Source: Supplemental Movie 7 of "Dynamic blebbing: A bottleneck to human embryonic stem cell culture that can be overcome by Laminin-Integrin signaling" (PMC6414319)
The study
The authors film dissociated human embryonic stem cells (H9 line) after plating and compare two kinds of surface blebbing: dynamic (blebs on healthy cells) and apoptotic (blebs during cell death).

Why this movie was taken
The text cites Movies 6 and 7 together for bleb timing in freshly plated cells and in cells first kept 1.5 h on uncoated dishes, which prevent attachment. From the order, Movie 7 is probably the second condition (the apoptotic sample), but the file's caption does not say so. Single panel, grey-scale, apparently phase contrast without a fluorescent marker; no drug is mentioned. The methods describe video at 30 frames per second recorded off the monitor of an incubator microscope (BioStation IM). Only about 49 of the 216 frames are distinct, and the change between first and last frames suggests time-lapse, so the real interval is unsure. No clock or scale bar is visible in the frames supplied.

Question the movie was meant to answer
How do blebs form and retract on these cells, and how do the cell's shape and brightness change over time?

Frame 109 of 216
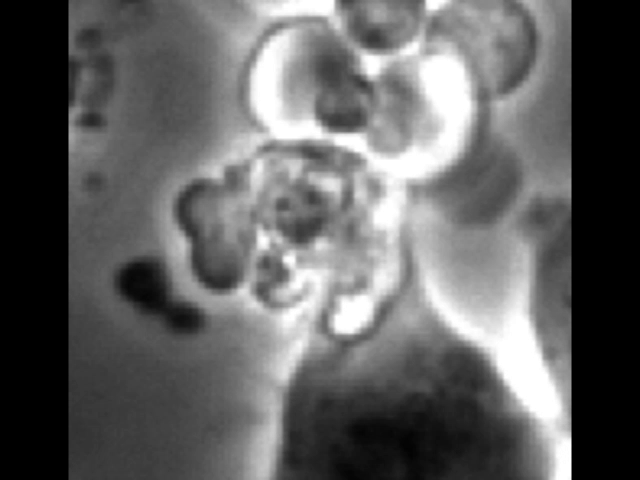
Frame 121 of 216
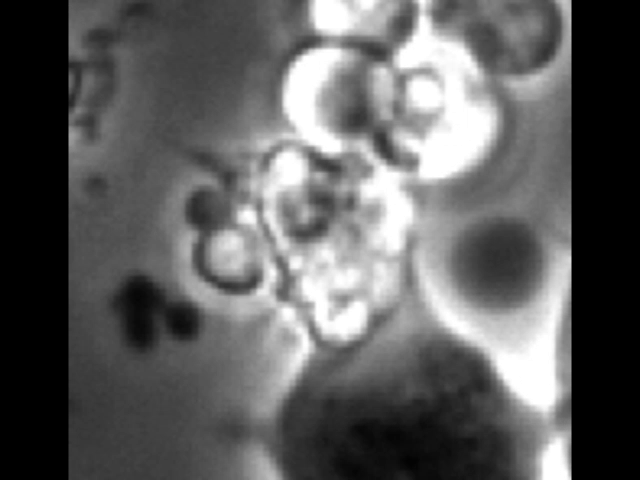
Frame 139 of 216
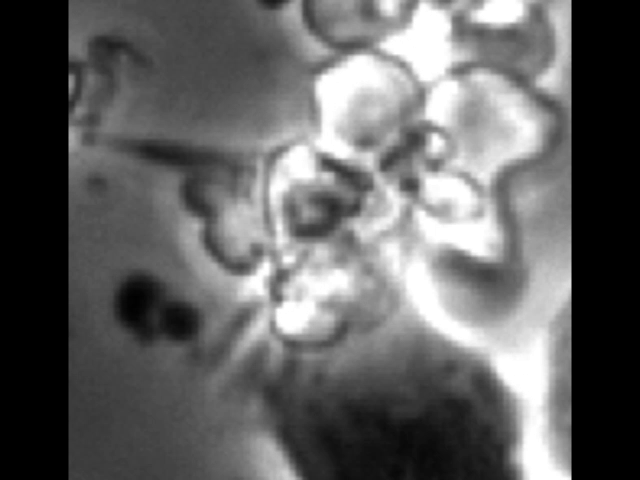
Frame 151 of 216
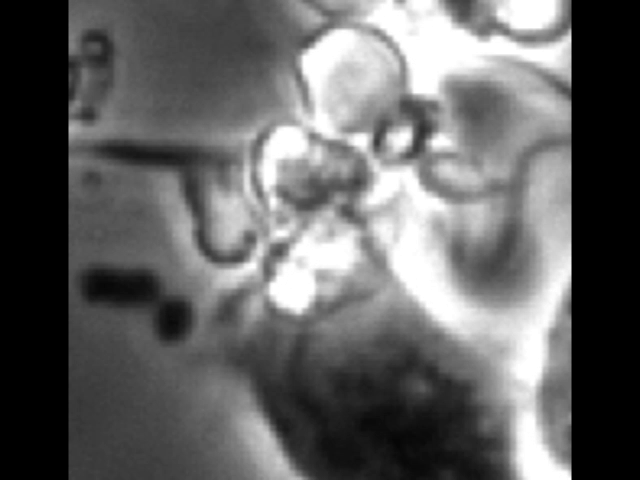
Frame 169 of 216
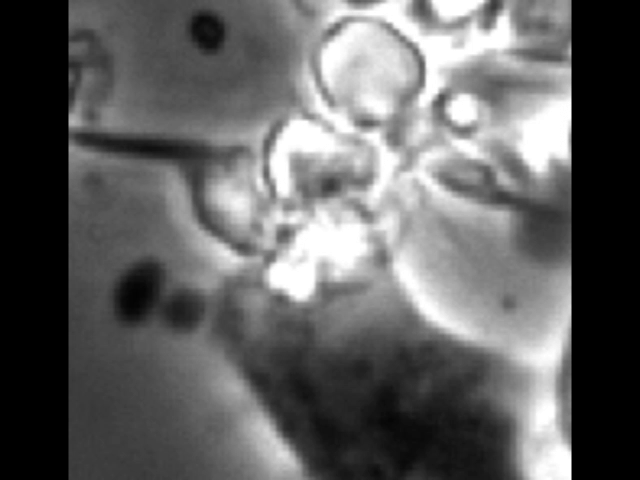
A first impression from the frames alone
A long-lived bleb becomes a stretched adhesive-looking web instead of retracting or being shed. Frames: the flank bleb notches (109), forms two spheres (115-121), fuses into a scalloped and then U-shaped lobe (127-157), turns angular (163) and straightens into a triangular web (169-211). Its edge runs into a process whose tip advanced away from the cell at 121-139. Established: blebs usually retract, or detach in apoptosis, and blebs can also seed adhesion or lamellae in spreading cells. Inference: pressure gives way to line tension, so a cell that looks apoptotic may still anchor, or a dying core may pull on a fixed fibre. This is a third fate outside the dynamic/apoptotic pair.

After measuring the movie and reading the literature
A rounded bleb becomes a straight-edged web
On one stem cell that looks as if it is dying, a rounded surface bulge is not seen to shrink back or break off: it merges with a thin arm growing out of the cell cluster and ends as a straight-edged triangle, but whether it sticks to the dish, and whether the cell is really dying, cannot be told from this movie.

What could not be tested comes first. There is no membrane, caspase or adhesion label, no cut, and no clock, so which cell owns the web, whether that cell is dying, and whether the web is held or under tension are all open. The evidence is one bleb on one cell in one of five movies opened.

The shape change itself is real. Movie 7 contains 36 distinct images, each shown six times, and 18 of them cover the event. A phase-dark bleb on the left flank of a bright, irregular cell notches, appears as two spheres, and touches a thin process that first shows at frame 121. The outline becomes a U-shaped lobe, turns angular at 163, and ends as a triangle with a nearly straight free edge. The traced edge falls from an arc-to-chord ratio of 1.38 at 127 to 1.03 at 211, unevenly before 163, and with hand-set end points that moved between 163 and 169.

The process grows outward from the cluster and leaves the crop by about 151, which speaks against a core pulling on an old, fixed fibre. It also swings by about 34 pixels, while static debris shifts at most 9, and then moves much less, to within about 8 pixels after drift correction. Most of the straightening happens during the last swing, before the process settles, so I cannot say that being held caused it.

The cell begins round and bright and then blebs brightly, as in the rounding-then-apoptotic row of Fig. 1H, and its body never flattens or darkens. Yet the flank bleb is dark, which the paper associates with dynamic blebbing. I favour a late apoptotic protrusion with a bleb merged into its base (about 40%), over spreading by the same cell (30%), for which movie 5 gives a similar final shape, and a contribution from another cell (22%).

None of the four other movies shows the sequence, but only two resolve blebs. The paper reports blebs that do not retract, blebs that pinch off, and attachment after blebbing; Fig. 2, tied to this movie, plots times and sizes only. Figs 3-5 and the supplementary figures remain unopened. String-like protrusions after apoptotic blebbing are known, as are blebs before adhesion or switching to lamellipodia. A third fate beyond the dynamic/apoptotic pair is too strong a claim for one unlabelled event. It is a modest case worth repeating with labels.

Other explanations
1) Local attachment and lamella-like spreading of the same, perhaps living, cell: about 30%. For: neighbours are spread; dark bleb; in movie 5 one bright cell becomes a dark triangular cell with similar corners; the paper describes blebbing, then attachment and spreading. Against: the body does not flatten or darken, and the process swings about 34 px first, so it was not adherent along its length then. No adhesion marker to decide.
2) Web or process belongs to another cell, or the bleb is a detached fragment caught on it: about 22%. For: crowded cluster, large changes between images, no membrane label, streaks from the dark cell below at 127-157. Against: the process first appears beside the central cell, its tip moves away, and its root joins the bleb outline.
3) Dying core pulling on a pre-existing fixed fibre: about 4%. Against: no process before 121, outward growth, swing.
4) Optical or display artefact: about 4%. Against: 18 independent images, debris shift at most 9.1 px against a swing of about 34 px, web region at most 3% saturated from 121 onward. Some end-point placement error in the trace remains.

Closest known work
Nearest opened: PMC4490561 (passages read): string-like apoptopodia form only after blebbing starts and help separate blebs; in monocytes beaded strings appear as blebbing ceases. Same: late outgrowth after blebbing. Differs: other cells, beads shed, no bleb stretched into a triangular sheet. What is left as new is only the shape sequence, in one bleb, on a human stem cell.
PMC6414319 (source, opened): blebs on hESC, slow or absent retraction in apoptosis, pinching off, later attachment; no bleb-to-web conversion in passages read.
PMC4773234 (passages read): newly seeded mesenchymal precursors show only blebs, later lamellipodia with blebs; suggests blebs initiate attachment. Differs: living cells, no single bleb followed into a web.
PMC3989058 (review, passages read): cells switch between blebs and lamellipodia, in Walker cells with substrate adhesiveness. Differs: migrating living cells.
PMC6170572 and PMC5655817 (anastasis; search summaries only, not opened): a lead only, since death and recovery are both unproven here.

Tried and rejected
Real-time speed and micrometres per minute: rejected, no clock or scale in movie 7. First threshold segmentation: mixed bleb, process and debris and missed the faint tip; replaced by valley profiles. Pre-existing fixed fibre: not supported. Concave tension arc: rejected, edge ends almost straight. 'Straightens once the process is held': withdrawn on rechecking, because 19 of the 26 px fall from 163 to 211 comes by 181, during the last swing, and the hold is only good to about 8 px after drift correction. Drift: too small to explain the swing. Bleb volume passing into the process: its summed darkness rises about fourfold from 127 to 199, but this includes growth in length and background changes, so not used. Right-hand Y-shaped strand as a second case: not counted, parentage unclear. Literature searches matched words loosely, so absence from them is weak evidence.

